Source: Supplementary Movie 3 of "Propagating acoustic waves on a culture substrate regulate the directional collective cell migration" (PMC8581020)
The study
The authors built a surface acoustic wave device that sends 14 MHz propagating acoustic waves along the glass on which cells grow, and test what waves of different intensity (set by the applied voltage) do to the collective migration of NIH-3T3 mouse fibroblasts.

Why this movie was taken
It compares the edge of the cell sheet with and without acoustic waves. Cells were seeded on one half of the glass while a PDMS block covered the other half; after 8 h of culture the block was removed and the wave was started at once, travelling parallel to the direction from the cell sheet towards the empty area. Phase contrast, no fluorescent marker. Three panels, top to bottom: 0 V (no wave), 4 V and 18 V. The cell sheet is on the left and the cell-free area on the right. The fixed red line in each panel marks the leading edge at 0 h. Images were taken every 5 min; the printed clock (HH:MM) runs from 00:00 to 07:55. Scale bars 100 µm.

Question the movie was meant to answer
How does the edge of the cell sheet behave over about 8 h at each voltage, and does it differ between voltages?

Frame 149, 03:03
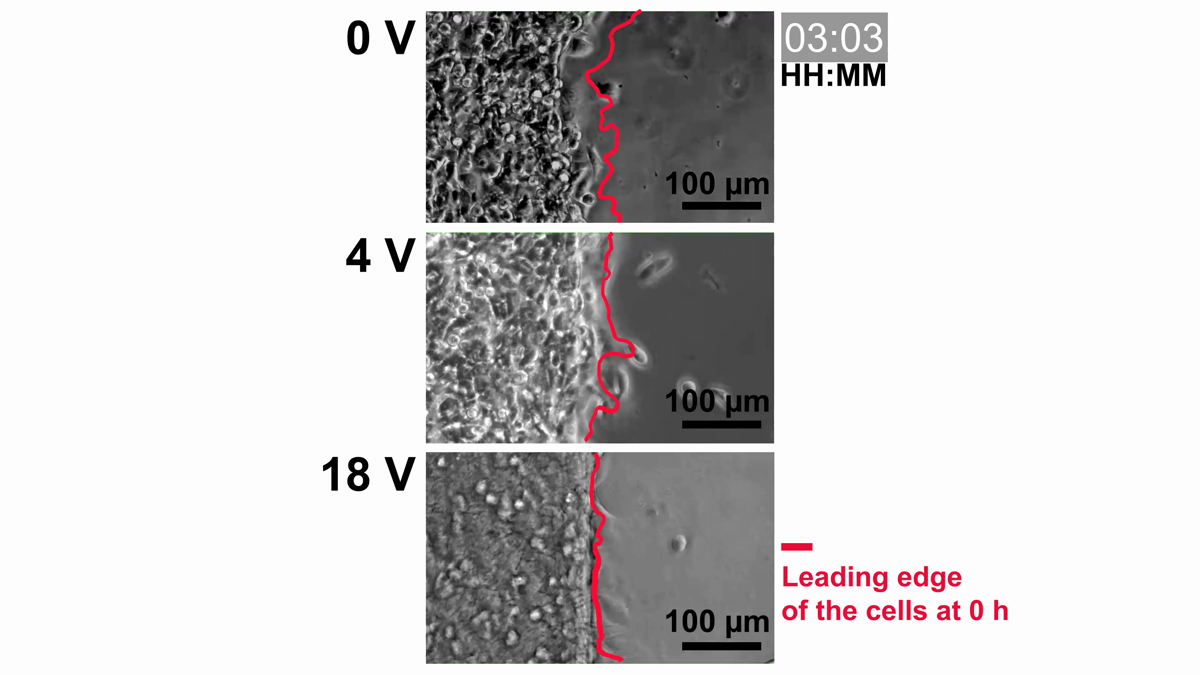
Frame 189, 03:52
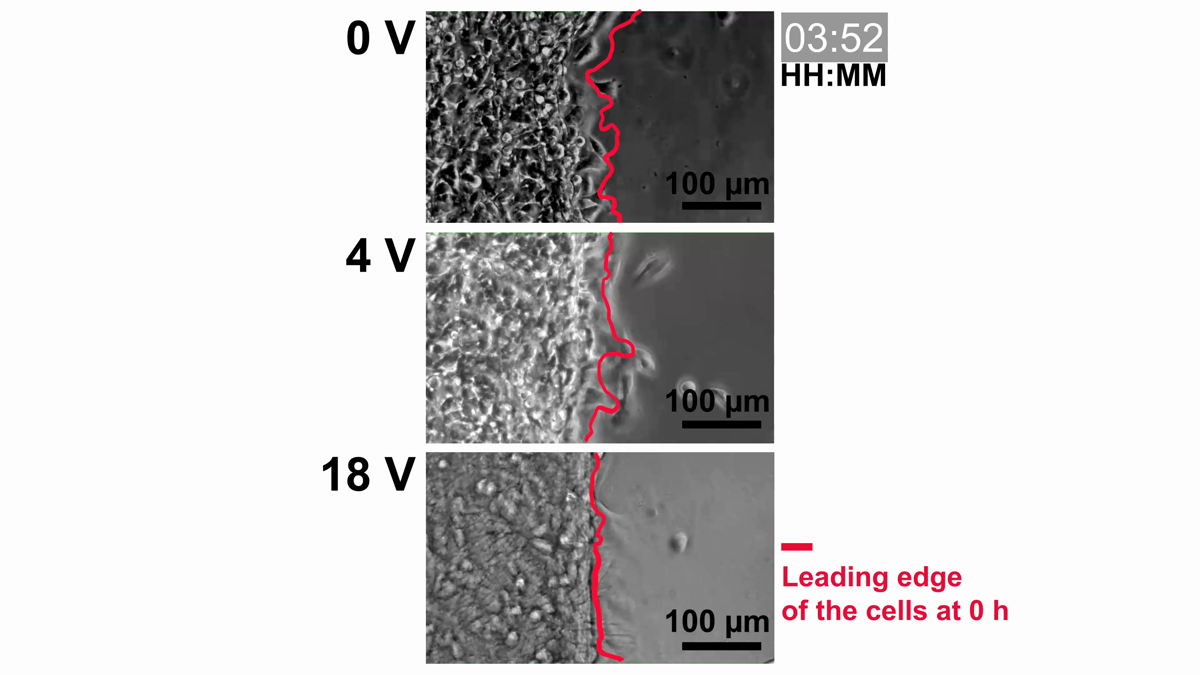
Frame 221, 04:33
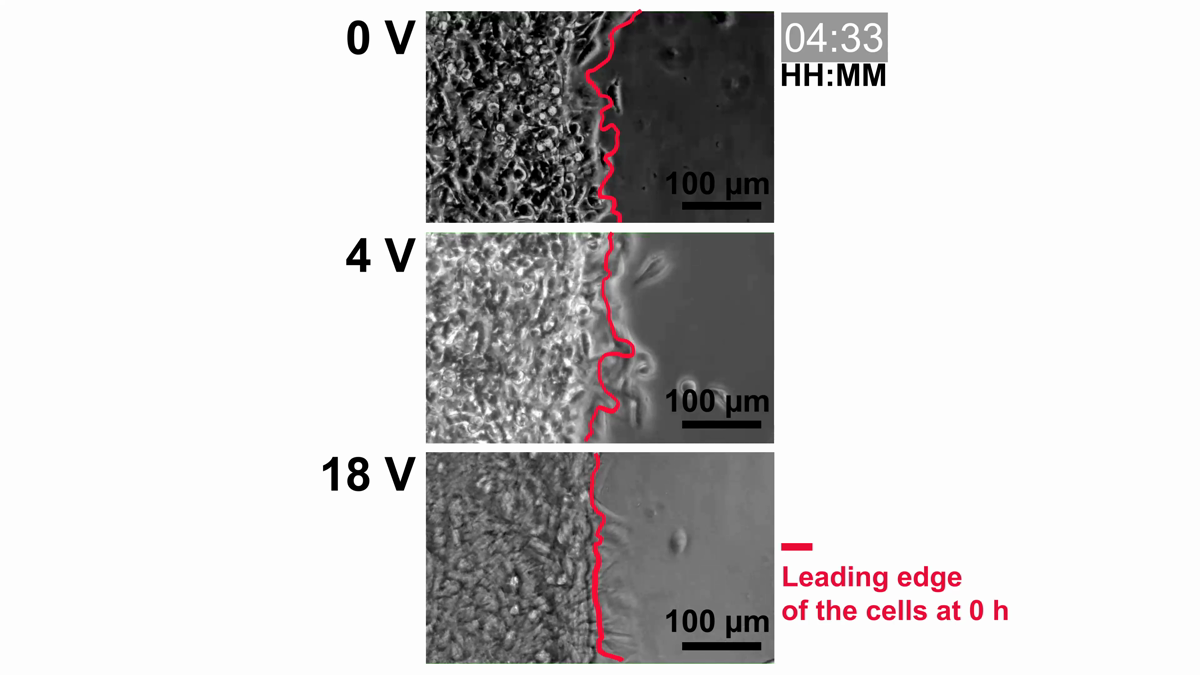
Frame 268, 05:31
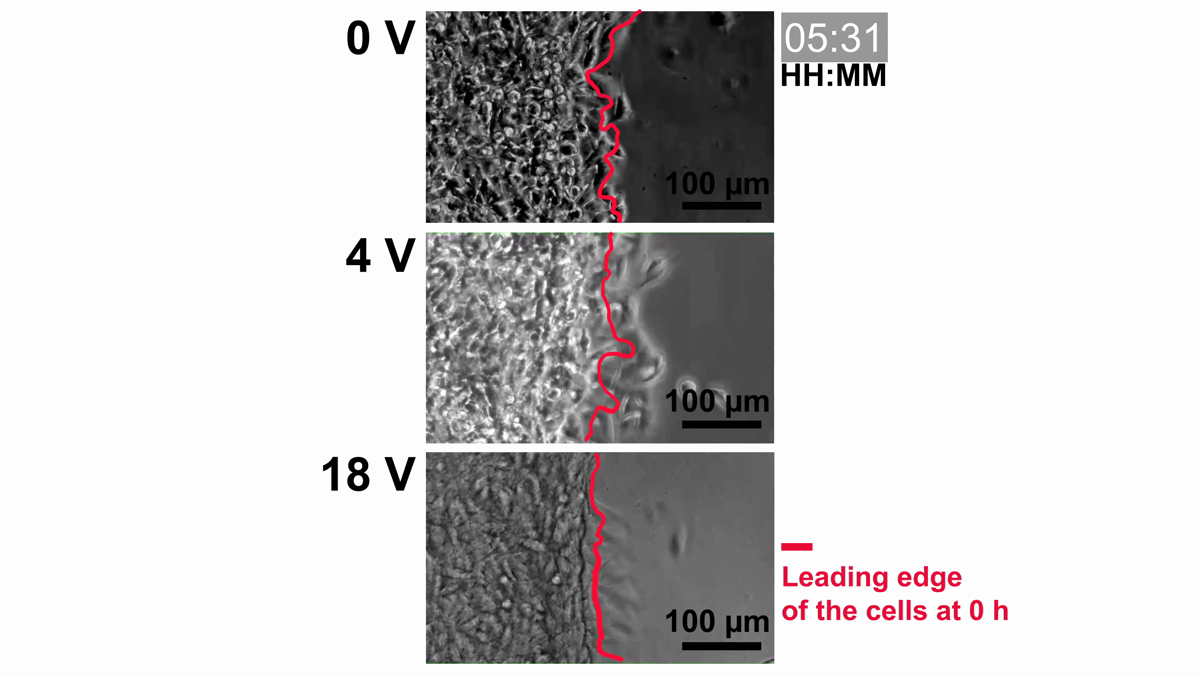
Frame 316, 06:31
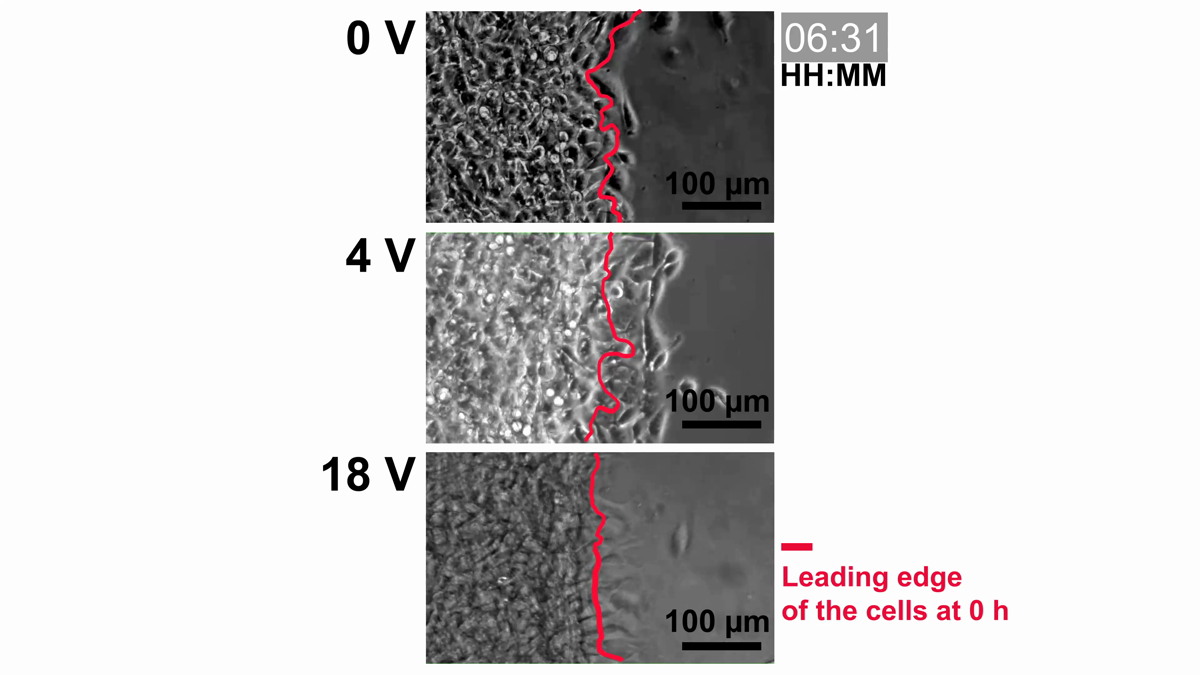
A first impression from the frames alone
The front stays anchored while the dense sheet behind it withdraws. Frames: fan-like protrusions cross the 0 h line from about 02:35 and keep nearly the same reach for hours. The dense border behind them slips back, slowly from about 04:00 and fastest at the end, and thin strands stretch between the two. The glass marks and the lone cell are still over this period, so field drift does not explain it. Known: fibroblast advance needs protrusion, adhesion and body translocation to be coupled. Inference: strong waves may leave protrusion and front adhesion intact while body or rear adhesion fails or contractility rises. The slow withdrawal could be an early sign of sheet peeling, which another 18 V movie of the study shows. This differs from simple inhibition of motility.

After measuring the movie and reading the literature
Strong sound waves: cell sheet shrinks, feet lag
In one fibroblast sheet under the strongest sound wave, the dense sheet shrank back about 30 micrometres while most of the thin feet ahead of it lagged behind, until roughly half of them also pulled back in the last hour and a half.

The claim that the front stays anchored to the end does not hold. In the last 85 minutes, 5 of 9 measurable distal lamella patches were pulled back 15-18 µm, at least as far as the dense border beside them. Nor does the withdrawal repeat: in the only other 18 V field, Movie 4, the border is still within a few micrometres for 55 minutes before a peel arrives from the far side.

What remains is real and narrower. In this one 18 V field, the dense border moves back about 30 µm between roughly 3 and 8 h, hardly at first and fastest in the last half hour. Glass marks and a lone cell shift by no more than about 5 µm, and dropping refocusing steps changes nothing. The same tracking sees the 0 V border advance 26 µm and the 4 V border stay put. The sheet shortens instead of sliding: tissue about 113 µm behind the border moves only 11 µm, a compression of about 17%. Between about 04:30 and 06:30, 6 of 8 measurable distal lamella patches lagged behind the border, creeping back about 5 µm against 11 µm, and thin strands bridged the two. So front and body part for about two hours, and then the lower half of the front gives way.

The likeliest cause is that the sheet partly loses its hold on the glass and its tension shortens it from the free edge, with the lamellae releasing later. Neither adhesion nor tension was imaged, so this is inference. It fits the authors' proposal that strong waves disturb actin and focal adhesions. Higher contractility, or a peculiarity of this dish, remains possible; actin bundle thickness overlaps widely between 0 and 18 V. The idea of an early sign of peeling was tested once and failed.

The paper already reports a drawback of the sheet after 6 h, negative speed at 18 V in three experiments, and delamination. The late retreat of the lamellae is that reported drawback. Not reported is that the dense border starts back about two hours earlier: the dashed edge in Fig. 4a follows the lamella tips. The 18 V field also drifts right by 12-22 µm early on, so its fixed starting line makes the advance look larger in this panel.

Sheet detachment by ultrasound is known, and contraction of released fibroblast sheets appears in abstracts. This is a small addition to the source paper's own result, seen in one of two 18 V fields.

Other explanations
1. Contraction of a dense, straight-edged sheet peculiar to this dish, independent of the wave, about 20%. For: 1 of 2 18 V fields; panels differ in density and edge shape. Against: mean speed at 6-8 h negative only at 18 V, n = 3.
2. Raised contractility without adhesion loss, about 20%. For: gradient, taut strands. Against: the text says stress fibres are rarely seen at 18 V. The bundle-thickness points in Fig. 6b (n = 10) overlap widely between 0 and 18 V, so this is weak evidence either way.
3. Direct push by flow or heat, about 4%. Against: lone cell still after about 3 h; 3.7 mPa shear and controlled temperature by the authors' estimates. A single spread cell is an imperfect control.
4. Focus change or drift, about 1%: excluded for 3-8 h.

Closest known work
Nearest: PMC8581020 (source, opened). Same: retraction and delamination at 18 V, proposed actin and focal-adhesion failure. Left as new: the dense border withdraws from about 3.5-4 h, before the reported drawback; the shortening is graded; most front lamellae lag until about 06:30.
Nearest other paper opened: PMC7289836 (passages): ultrasonic vibration at about 19.7 kHz detaches a myoblast sheet from the circumference; the passages do not describe front feet that lag.
PMC9139135 (review, passages): acoustic detachment of cells and the source's suppression at 18 V. PMC9877218 (one passage): ultrasound inhibits collective migration; no such geometry in it.
Search abstracts only, not opened: PMC13274700 and PMC3724772 (contraction of fibroblast sheets), PMC11378474 (wetting and de-wetting of monolayers).

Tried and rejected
Automatic edge and tip detection failed because of the red line and scale bar. A first fan-tracking script crashed and was corrected. Drift and refocus rejected for 3-8 h; uniform sliding rejected by the gradient; early peel not seen in Movie 4. The claim that the front stays anchored to the end is rejected for 5 of 9 distal patches. Literature searches gave no direct match, but cover titles and abstracts only.

